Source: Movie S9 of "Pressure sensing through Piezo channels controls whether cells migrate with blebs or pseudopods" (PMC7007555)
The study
The authors press on Dictyostelium amoebae moving under a thin agarose layer on glass, using a "cell squasher" that applies a defined uniaxial load, and test how the cells detect load and whether it changes how they move. Projections are scored as blebs (rounded, abrupt, membrane at first free of F-actin, leaving an F-actin scar at the former cortex) or pseudopods (more irregular, slower and steady, F-actin always at the leading edge).

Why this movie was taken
It appears to belong to a set (Movies S9–S12) testing null mutants in candidate ion channels. The mutants are a triple mutant (MscS and the Trp channels MclN and TrpP) and a double mutant (IplA and TrpP); which one is shown here is not certain. One panel, with one main cell in green, most likely a fluorescent F-actin reporter (not stated for this file). The label "400 Pa" is the applied load, present in both the first and last frames. No clock or scale bar is visible in these frames; frame interval unknown.

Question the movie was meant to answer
What projections does a cell lacking these channels make under load, where and how often?

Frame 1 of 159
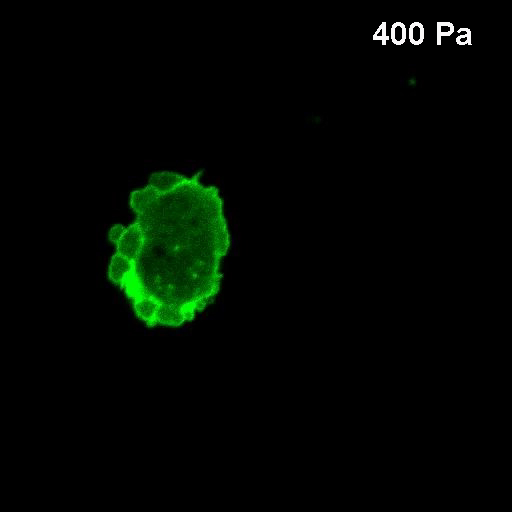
This Dictyostelium amoeba is squeezed between glass and loaded agarose, and its shape depends on a thin actomyosin cortex tethered to the plasma membrane. Myosin II contraction of that cortex pressurises the cytoplasm. Where the membrane tears free, fluid pushes out a bleb, which then builds a new cortex while the old one is left behind as a scar and taken apart. A pseudopod is instead driven by actin polymerising against the membrane. In wild-type cells, load is known to favour blebs. The experiment asks whether a mutant lacking candidate ion channels, which might admit calcium when the membrane is stretched, still makes that choice.

Already at 400 Pa, the cell appears to be blebbing heavily. Rounded lobes crowd one flank and both ends, several cut off from the cell body by an arc of what is probably F-actin reporter, as expected of scars. Their rims are labelled too, so these blebs have probably begun rebuilding cortex. One small lobe sits on a larger one, suggesting that a new bleb broke out through a rebuilt cortex. Dense actin patches lie among the lobes, perhaps contracted cortex or retracted blebs. The opposite flank keeps a continuous cortex with short spikes, and one filopodium-like spike projects from an end. A single frame cannot give expansion speed or direction of travel.

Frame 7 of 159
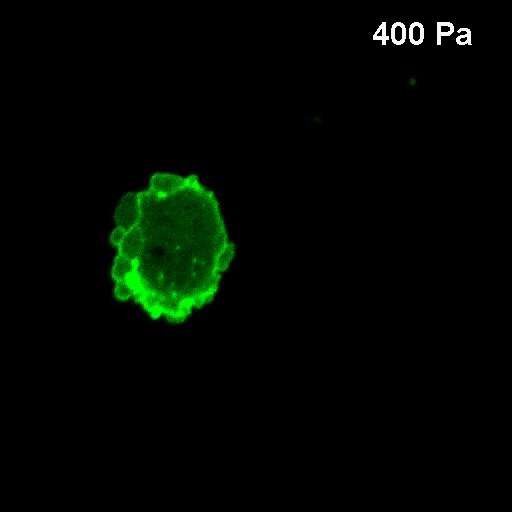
The mutant is making new blebs abruptly, so losing these channels has not abolished blebbing at 400 Pa. On the formerly smooth flank, a faint lobe bulges beyond the intact cortical arc, and within two frames its membrane carries a clear F-actin rim: the membrane detached first and cortex assembled afterward. A larger bleb then appears on the opposite upper flank between one sampled frame and the next. Its edge is still dim while the old cortex remains as a sharp scar, which argues against an actin-driven pseudopod.

Older blebs are further along. The scar beneath the mid-flank bleb fades, as expected if its actin is being disassembled, while the lobes at the lower end shrink into dense F-actin. That supports the earlier idea that such patches mark retracting blebs, probably pulled in by myosin II. The spike at the upper end gives way to a small actin-rich knob. Blebs on opposing sides produce little net displacement, suggesting that pressure is released without one stable front.

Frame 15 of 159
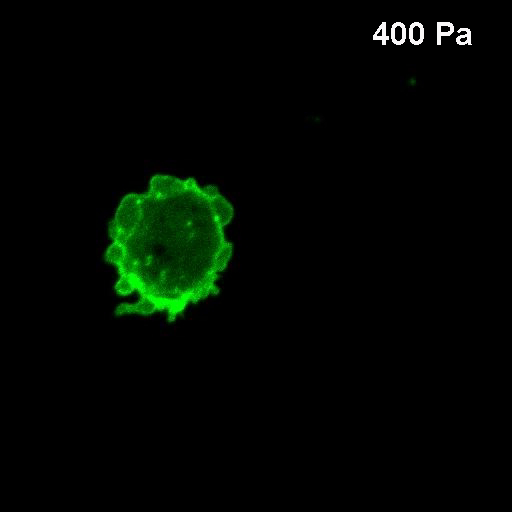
The mutant keeps running the full bleb cycle, now around most of its perimeter. On the upper flank that had been smooth, a large bleb appears at once, dim and rimless outside an intact cortical arc. It already has roughly four-fifths of its final area before any rim is visible. Two frames later its membrane carries F-actin and it then holds its size, so the new cortex probably stabilises the bleb more than it stops it. In other work on *Dictyostelium*, blebs nucleate and expand in under 0.1 s, much faster than cortex remodels (PMC5532237). A smaller bleb then emerges beside its upper edge, perhaps because the neighbouring membrane attachment was weakened.

Across the cell, the large bleb that was dim earlier has gained a rim, and its scar has thinned and broken up. The mid-flank bleb below it has lost its scar and merged with the cell body, so some blebs are absorbed rather than retracted.

The lower end draws in and stays rich in F-actin, consistent with myosin-driven contraction, while a short actin-filled spike projects from it. Beside the spike a faint lobe becomes labelled and lengthens into a narrow arm. It probably began as a bleb, but its slower extension could be a second bleb or actin-driven growth.

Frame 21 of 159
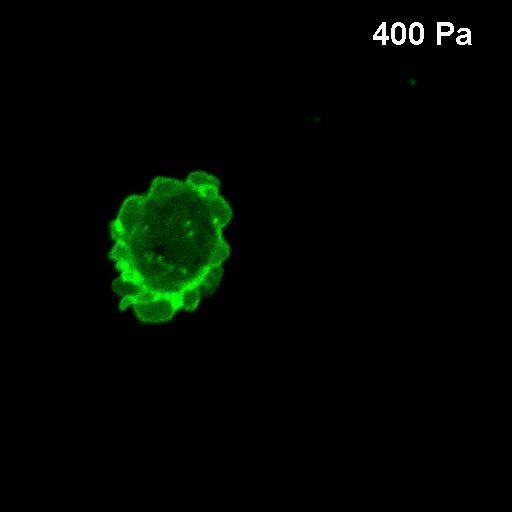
The mutant now blebs most vigorously from its actin-rich lower end. A broad bleb bursts out beneath the densest F-actin within two frames, then barely grows. A smaller one opens beside it, and a third appears on the adjacent flank, still dim outside an intact cortical arc. Dense actin there therefore does not only mark retracting blebs. Myosin contraction probably raises pressure or tears the membrane from the cortex locally, though weak membrane anchoring could also explain the site.

At the upper end, a faint lobe gains an F-actin rim by the next frame while a dimmer secondary lobe buds from its side. The small bleb beneath it has condensed into bright actin. The two large blebs on the opposite upper flank instead lose their scars and merge with the body.

The narrow arm has stopped lengthening and shortened, so it did not become a sustained pseudopod. With blebs on several sides, the cell still makes little net progress.

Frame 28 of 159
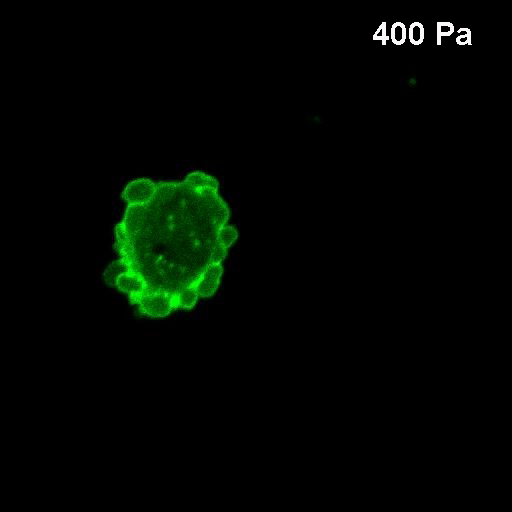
The mutant now opens blebs in the clefts between older ones. On the upper flank opposite the lower-end blebs, a faint lobe fills the notch between two absorbed blebs while the cortex behind it stays intact. Two frames later it has an F-actin rim, then it holds its size with the scar still beneath it. A smaller bleb repeats this sequence in a notch on the other flank. In other work on *Dictyostelium*, concave membrane is a favoured bleb site, because membrane tension there pulls outward, away from the cortex; that may add to the pressure here.

Curvature is not the whole explanation: near the lower end, a dim lobe emerges outside the convex, strongly labelled rim of an existing bleb, so rebuilt cortex can itself become a scar.

The dim bleb on the lower flank has gained its rim but keeps a dense scar, showing that reassembly outpaces scar removal there. The narrow arm has collapsed into an actin-rich patch, and small neighbouring blebs flatten, probably under contraction.

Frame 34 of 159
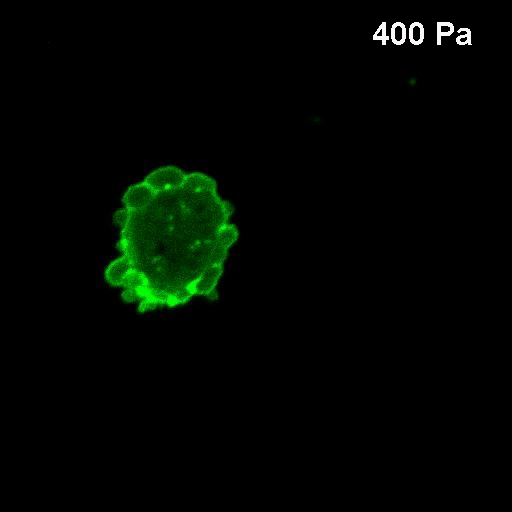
The mutant now adds membrane at its upper end while its lower end contracts. The cortex between two older upper blebs had been flat and intact; a broad bleb then fills that gap, dim outside an unbroken scar. It gains an F-actin rim within two frames and hardly grows further. Its scar then thins and breaks, leaving one dense spot. Disassembly could leave such a remnant, but myosin probably also gathers the released network.

At the lower end, the dim lobe outside an older bleb acquires its rim in a single frame, then stays nearly the same size. That older bleb shrinks into dense F-actin, and the large terminal bleb flattens, consistent with contraction. This may raise pressure throughout the cell: small faint lobes now appear on both upper flanks and beside the lower blebs. The advance is slight, and blebs still open all round, so the cell has not yet settled on one front.

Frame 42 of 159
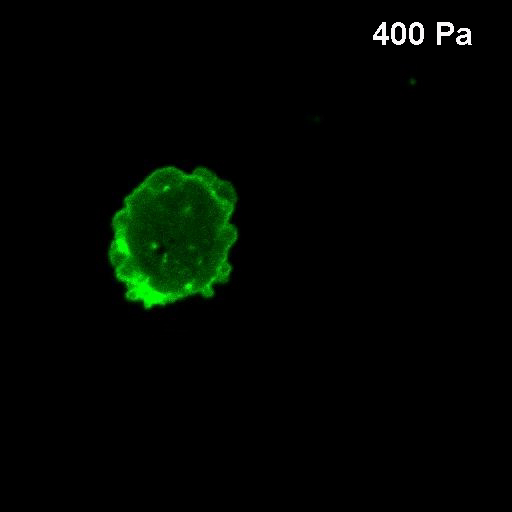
The mutant begins to advance stepwise at its upper flank, using one bleb's rebuilt cortex as the base for the next. The upper bleb facing away from the dense actin has lost its scar and joined the body. A faint lobe then bursts through its rim, and one frame later a broader bleb opens alongside, leaving the old cortex as a continuous scar beneath both. This spread along the flank suggests that detachment peels onward from the first tear, though nearby membrane could also fail independently under the shared pressure.

At the opposite lower end, the large bleb shrinks and separate actin patches merge into one dense mass, probably through myosin-driven contraction. This gives the cell a clearer contractile rear, with the newest large blebs opposite it. Polarity is still incomplete: a dim bleb opens beside a dense patch on the rear flank and gains a rim, and small blebs persist elsewhere. Net movement remains slight, with no evident sustained pseudopod.

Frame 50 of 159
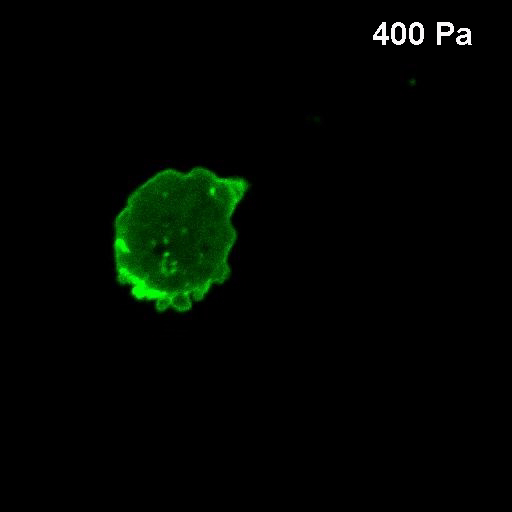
The mutant now makes its clearest pseudopod-like projection, at the upper flank opposite the contractile rear. The scar behind the two newest blebs condenses to one dense spot with little change in its total F-actin, so the old network was probably gathered before being dismantled. The outer bleb's rebuilt cortex then becomes the base of an angular tip that fills with F-actin and creeps forward, sharpening as it goes. The tip first appears as a dim lobe outside that cortex, so it may have started as another bleb. It then gains ground in several successive small steps rather than one jump, which fits actin polymerising against the membrane. The channels' absence therefore does not rule out a mixed bleb and actin-driven front.

Blebbing continues at the rear, beside the dense F-actin: one dim bleb emerges outside smooth cortex and gains a rim, and a second repeats this next to it. The other rear-flank blebs flatten, probably under myosin contraction.

Inside the cell, F-actin spots organise into a small open ring, perhaps around an internalised vesicle or at the substrate surface.

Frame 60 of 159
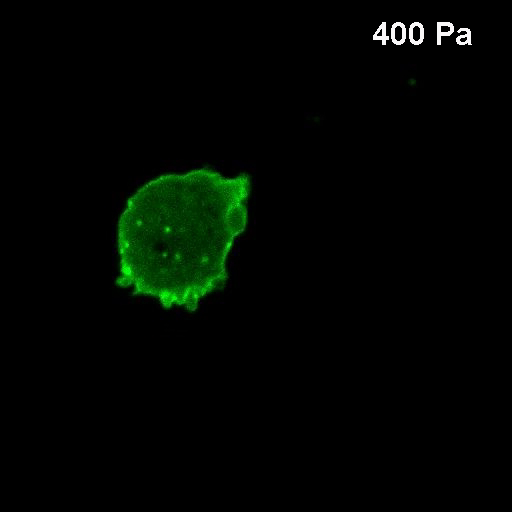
The mutant switches back from actin-driven protrusion to blebbing at its front, so the two modes sit side by side. The pseudopod-like tip extends once more through a small lobe that is dim at first and then fills, after which it stalls and blunts while still rich in F-actin. In the concave flank at its base, a rounded bleb then reaches nearly full size between sampled frames, with a faint rim outside an intact cortical scar. The rim strengthens over the following frames while the bleb grows only slightly, so most of the expansion came before the cortex was rebuilt. The notch may have favoured detachment, since membrane tension there pulls away from the cortex.

At the rear, the dense F-actin mass breaks into smaller patches as its blebs shrink into actin-rich knobs, so actin there is probably being disassembled or redistributed. A small new bleb still opens beside one remaining patch. The internal ring disperses, leaving separate spots, perhaps actin at endocytic sites or vesicles.

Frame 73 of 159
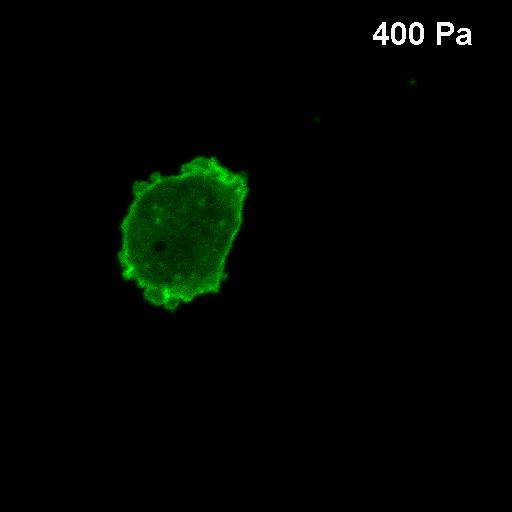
The mutant shifts its protrusive activity from the stalled tip to the adjoining upper flank. A small faint lobe there becomes rich in F-actin, then protrusion spreads sideways toward the tip, and a dimmer lobe rises over the labelled edge before filling in too. Small blebs overlapping on rebuilt cortex could produce this irregular, actin-rich fringe, though actin polymerisation probably contributes to its slower growth; scoring it as purely one mode would be risky. The tip shortens into a blunt corner, while the notch bleb loses its scar and joins the body, smoothing the concavity.

Blebs elsewhere are clearer. On the other upper flank a dim lobe appears outside intact, convex cortex, gains a rim and then holds its size; a smaller one follows beside it. At the rear, a large bleb opens next to dense F-actin, followed by a smaller neighbour, so the contractile end still vents pressure.

The internal F-actin spots fade as others appear elsewhere, suggesting short-lived assemblies, perhaps endocytic sites.

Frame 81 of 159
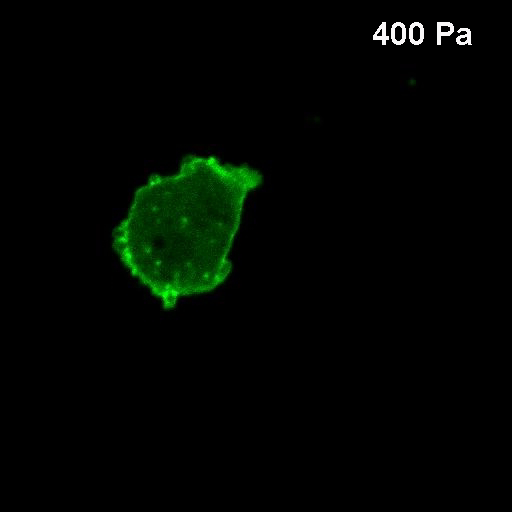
The mutant restarts protrusion at the blunt corner left by the stalled tip. A faint lobe appears there, and for a few frames it stays dimmer than the bright older cortex running along its base, as a bleb would. It then fills with F-actin and pushes outward in similar steps over several successive frames, becoming a broad, ragged projection as the line at its base blurs. That steady, irregular growth fits a pseudopod driven by actin polymerisation, perhaps launched from a small bleb. The corner is therefore a recurring protrusion site, so the earlier stall was a pause rather than abandonment, and this cell can still extend a pseudopod-like projection at 400 Pa.

Blebbing continues elsewhere at the same load. On the lower flank below the pseudopod, a bleb opens outside intact cortex, gains a rim and then holds its size over its scar. A smaller one emerges among actin patches on the opposite flank. The rear blebs shrink to a narrow, actin-rich knob, probably by myosin contraction, while an older upper-flank bleb loses its scar and joins the body.

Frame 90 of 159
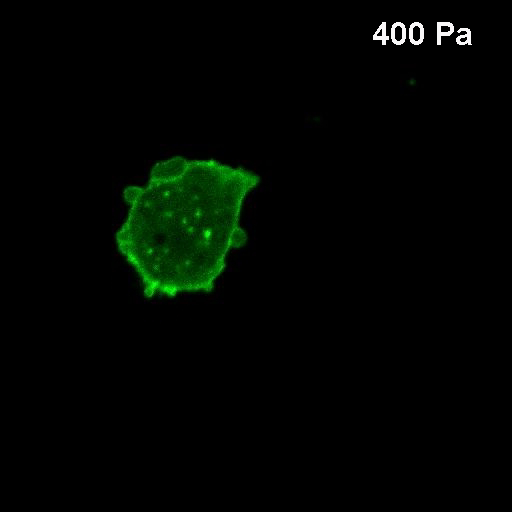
The mutant's protrusion swings back from the pseudopod to blebbing, with three blebs opening in turn at separate sites. The first starts as a faint lobe on a convex upper flank and has a complete F-actin rim by the next frame; the second leaves the nearly straight flank below the pseudopod. The third and largest fills the concave notch on the upper side. It is caught while still inflating: a dim, partial lobe roughly doubles in area by the next frame, when it already carries a rim. Each lies outside an intact scar, and once rimmed they barely grow. The notch again fits curvature helping detachment, but the other sites show that concavity is not required.

The pseudopod stops advancing, loses its dense F-actin filling and narrows to a pointed corner, so actin there is probably disassembling faster than it polymerises. The rear knob shortens into dense actin, probably by myosin contraction, while a small bleb opens beside it.

More F-actin spots appear inside the cell. A bright one, present from about frame 84, stays in place to the end of the interval; endocytic or substrate-facing actin patches are possible.

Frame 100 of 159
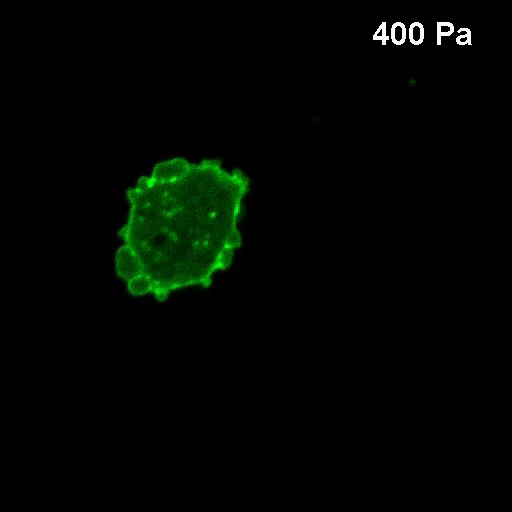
The mutant returns to blebbing around almost its whole perimeter, and it gives up its protruding corner. Most new blebs open beside existing ones. A dim bleb bursts out next to the dense rear F-actin, and a small one fills the notch beside the large upper bleb. Another appears below the existing bleb on the flank under the corner. Later the largest opens above the rear bleb, nearly rimless outside intact cortex, and has a rim two frames later. These positions fit concave bleb necks favouring detachment, although tearing that weakens neighbouring attachments could also do it.

The pointed corner pulls back and blunts while small faint lobes appear around it, so the former pseudopod site is now probably blebbing as its actin support weakens. The large upper bleb keeps its size as its scar breaks into bright spots, while older side blebs shrink. With activity spread all round, the cell loses its point without becoming rounder overall, and its centre stops advancing and begins to slip back.

Inside, some F-actin spots fade and short curved streaks appear, their role unclear.

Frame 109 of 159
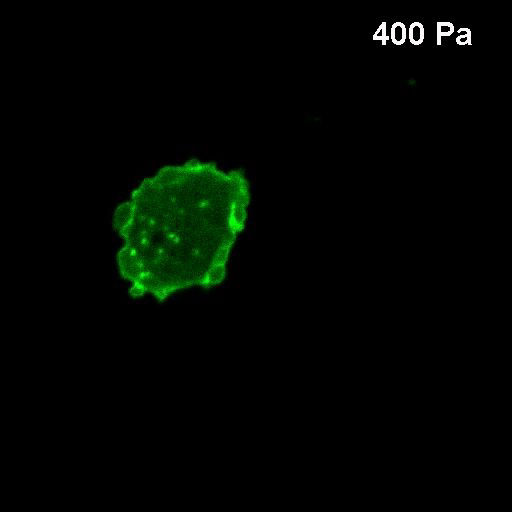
The mutant keeps blebbing on nearly every side, and one old cortex gains a great deal of F-actin before clearing. On the flank below the blunted corner, a faint elongated lobe gains an F-actin rim within a frame, while the scar beneath it thickens and brightens, then condenses toward the bleb's lower neck as the bleb shortens. The F-actin signal there at least doubles before it starts to fall, which gathering the existing scar cannot explain by itself. Local actin assembly, or network drawn in from neighbouring cortex, probably adds to it, with myosin perhaps compacting the result. Elsewhere the usual course holds, as the large upper bleb loses its scar and joins the body.

New blebs again open beside older ones or on rebuilt cortex. One opens between an older lower-flank bleb and a short spike at the lower corner; another emerges from a just-absorbed rear bleb, then shrinks into dense actin. Later a larger one appears on the opposite flank, dim-rimmed outside intact cortex. With no dominant front, the cell stays in place.

Several internal F-actin spots persist around a dark, vacuole-like area while others fade, consistent with vesicle-associated actin.

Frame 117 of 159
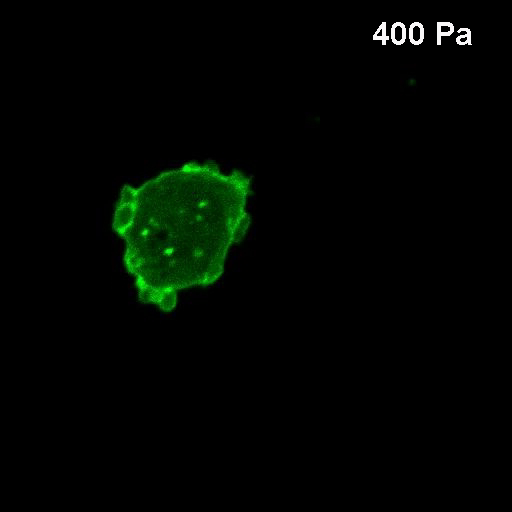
The mutant clears the scar that had gathered so much F-actin while opening new blebs close by. On the flank below the blunted corner, that scar dims and largely disappears as its bleb joins the body, about as soon as other scars have cleared, so its extra F-actin did not visibly delay disassembly. A new bleb then appears just below that site within one frame, already faintly rimmed outside the cortical line.

At the lower end, a small angular tip extends into a knob filled with F-actin, then a rounder, dimmer lobe opens and gains a rim. It may have begun as actin-driven growth before the membrane tore free. On the opposite flank, a faint lobe rises at the neck of a persisting bleb and is rimmed two frames later, while the large bleb below shrinks around condensing actin. The corner stays ragged without sustained extension.

F-actin beside the dark, vacuole-like area turns over rather than simply fading: the pair on one side dims, a spot on the other side brightens and persists, and a new bright bar forms at a similar distance below. That leaves association with a vesicle possible but unproven.

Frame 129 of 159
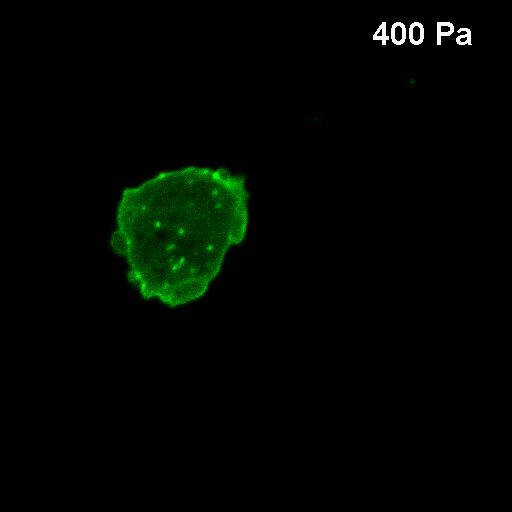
The mutant is now absorbing several blebs at once, so much of its outline becomes smooth while its lower end moves outward. A broad bleb fills the notch beside the small terminal bleb within two frames, dim and rimless outside intact cortex. It has a complete F-actin rim two frames later, then holds its size as the scar beneath it thins. The wall between the two blebs also fades, so neighbouring blebs can fuse into one cortex-bound space.

The paired blebs on one upper flank and the bleb on the opposite flank lose most of their scars and join the body, probably as the old cortex is disassembled, while the small upper blebs flatten. Just below the absorbed pair, a round bleb then appears in the notch, already faintly rimmed. The lower end, once contracting and packed with dense F-actin, now protrudes, so this cell keeps no fixed rear.

One internal F-actin assembly briefly curves into a horseshoe, then closes to a streak, perhaps an endocytic structure.

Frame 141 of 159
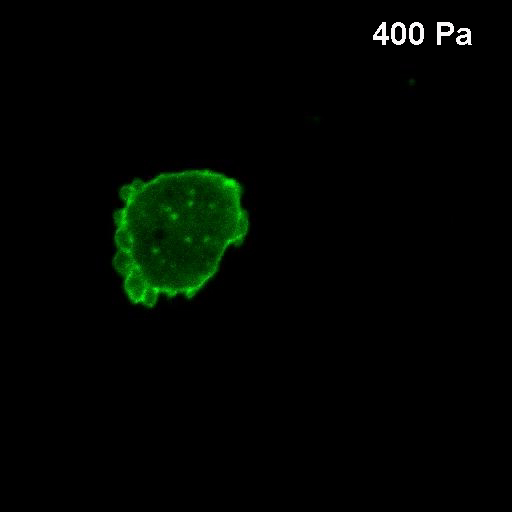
The mutant now concentrates its blebbing along one flank, building a near-continuous row of blebs while the former protruding corner contracts. Beside a dense actin patch on the lower flank, a dim lobe appears, then gains an F-actin rim within two frames and a second lobe at its tip. Another bleb opens against its neck and rims equally fast, a pair forms higher up, and finally blebs fill both sides of the persisting mid-flank bleb. This neighbour-by-neighbour spread fits bleb necks favouring further detachment, or attachments failing from adjacent tears.

At the opposite corner, ragged lobes give way to a compact block of F-actin that later dims. Myosin probably gathers the network there and may add pressure, yet a dim bleb also opens on the nearby flank, so polarity is incomplete.

The broad lower bleb loses its scar and is absorbed, but that edge then draws inward, so its earlier expansion gained no lasting ground. The internal horseshoe-derived streak fades, consistent with a transient assembly.

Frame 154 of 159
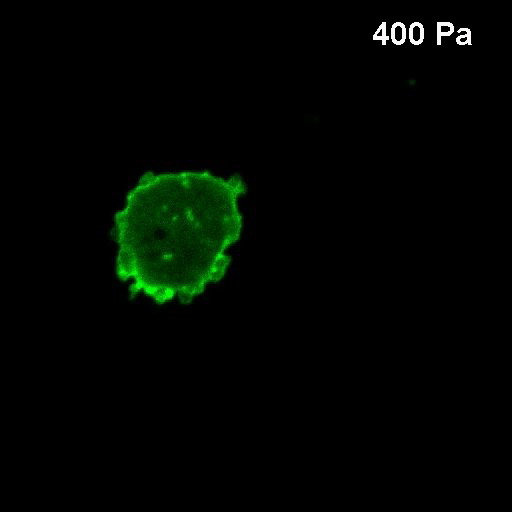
The mutant clears the blebs along its most active flank and moves blebbing to other parts of its edge. Most scars in that row fade as the mid-flank blebs join the body, while the lower ones shrink into a dense, uneven F-actin mass, probably pulled in by myosin. A few small blebs still open beside this mass, so contraction there does not seal the membrane to the cortex.

The long smooth cortex on the opposite lower flank then gives way. A faint lobe rises outside it, enlarges over the next sampled frame and becomes an F-actin-rimmed bleb with its scar still in place. This fits pressure from the contracting end reaching distant membrane, though local weakening of attachments would look the same. At the former protruding corner, the compact F-actin disperses before a dim, ragged lobe emerges and gains actin more gradually, so its mode is ambiguous.

The cell stays in place. Internally, several long-lived spots fade as short actin bars appear.

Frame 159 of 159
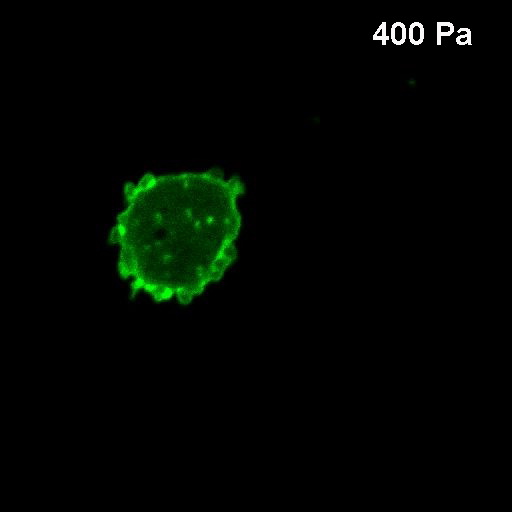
The mutant ends the movie still blebbing all round its edge at 400 Pa. A second bleb appears beside the existing one on the upper flank, already faintly rimmed when first clear. Another fills the notch above the persisting bleb on the opposite lower flank, and a dim, nearly rimless lobe rises outside intact cortex next to the ragged corner. Two of these sites adjoin bleb necks, again fitting easier detachment there.

The faint mid-flank lobe gains its F-actin rim, then the scar beneath it brightens into a dense spot; the older upper-flank bleb's scar does likewise. Bright spots have now formed in scars at several sites and times, probably where myosin gathers the detached network, though local actin assembly could contribute, as it probably did at the brightest scar below the corner.

Across the movie, losing these channels left this cell able to bleb abundantly and extend an occasional actin-driven projection. Without unloaded or wild-type footage here, the movie cannot show whether load raised its blebbing or whether the rate is normal.

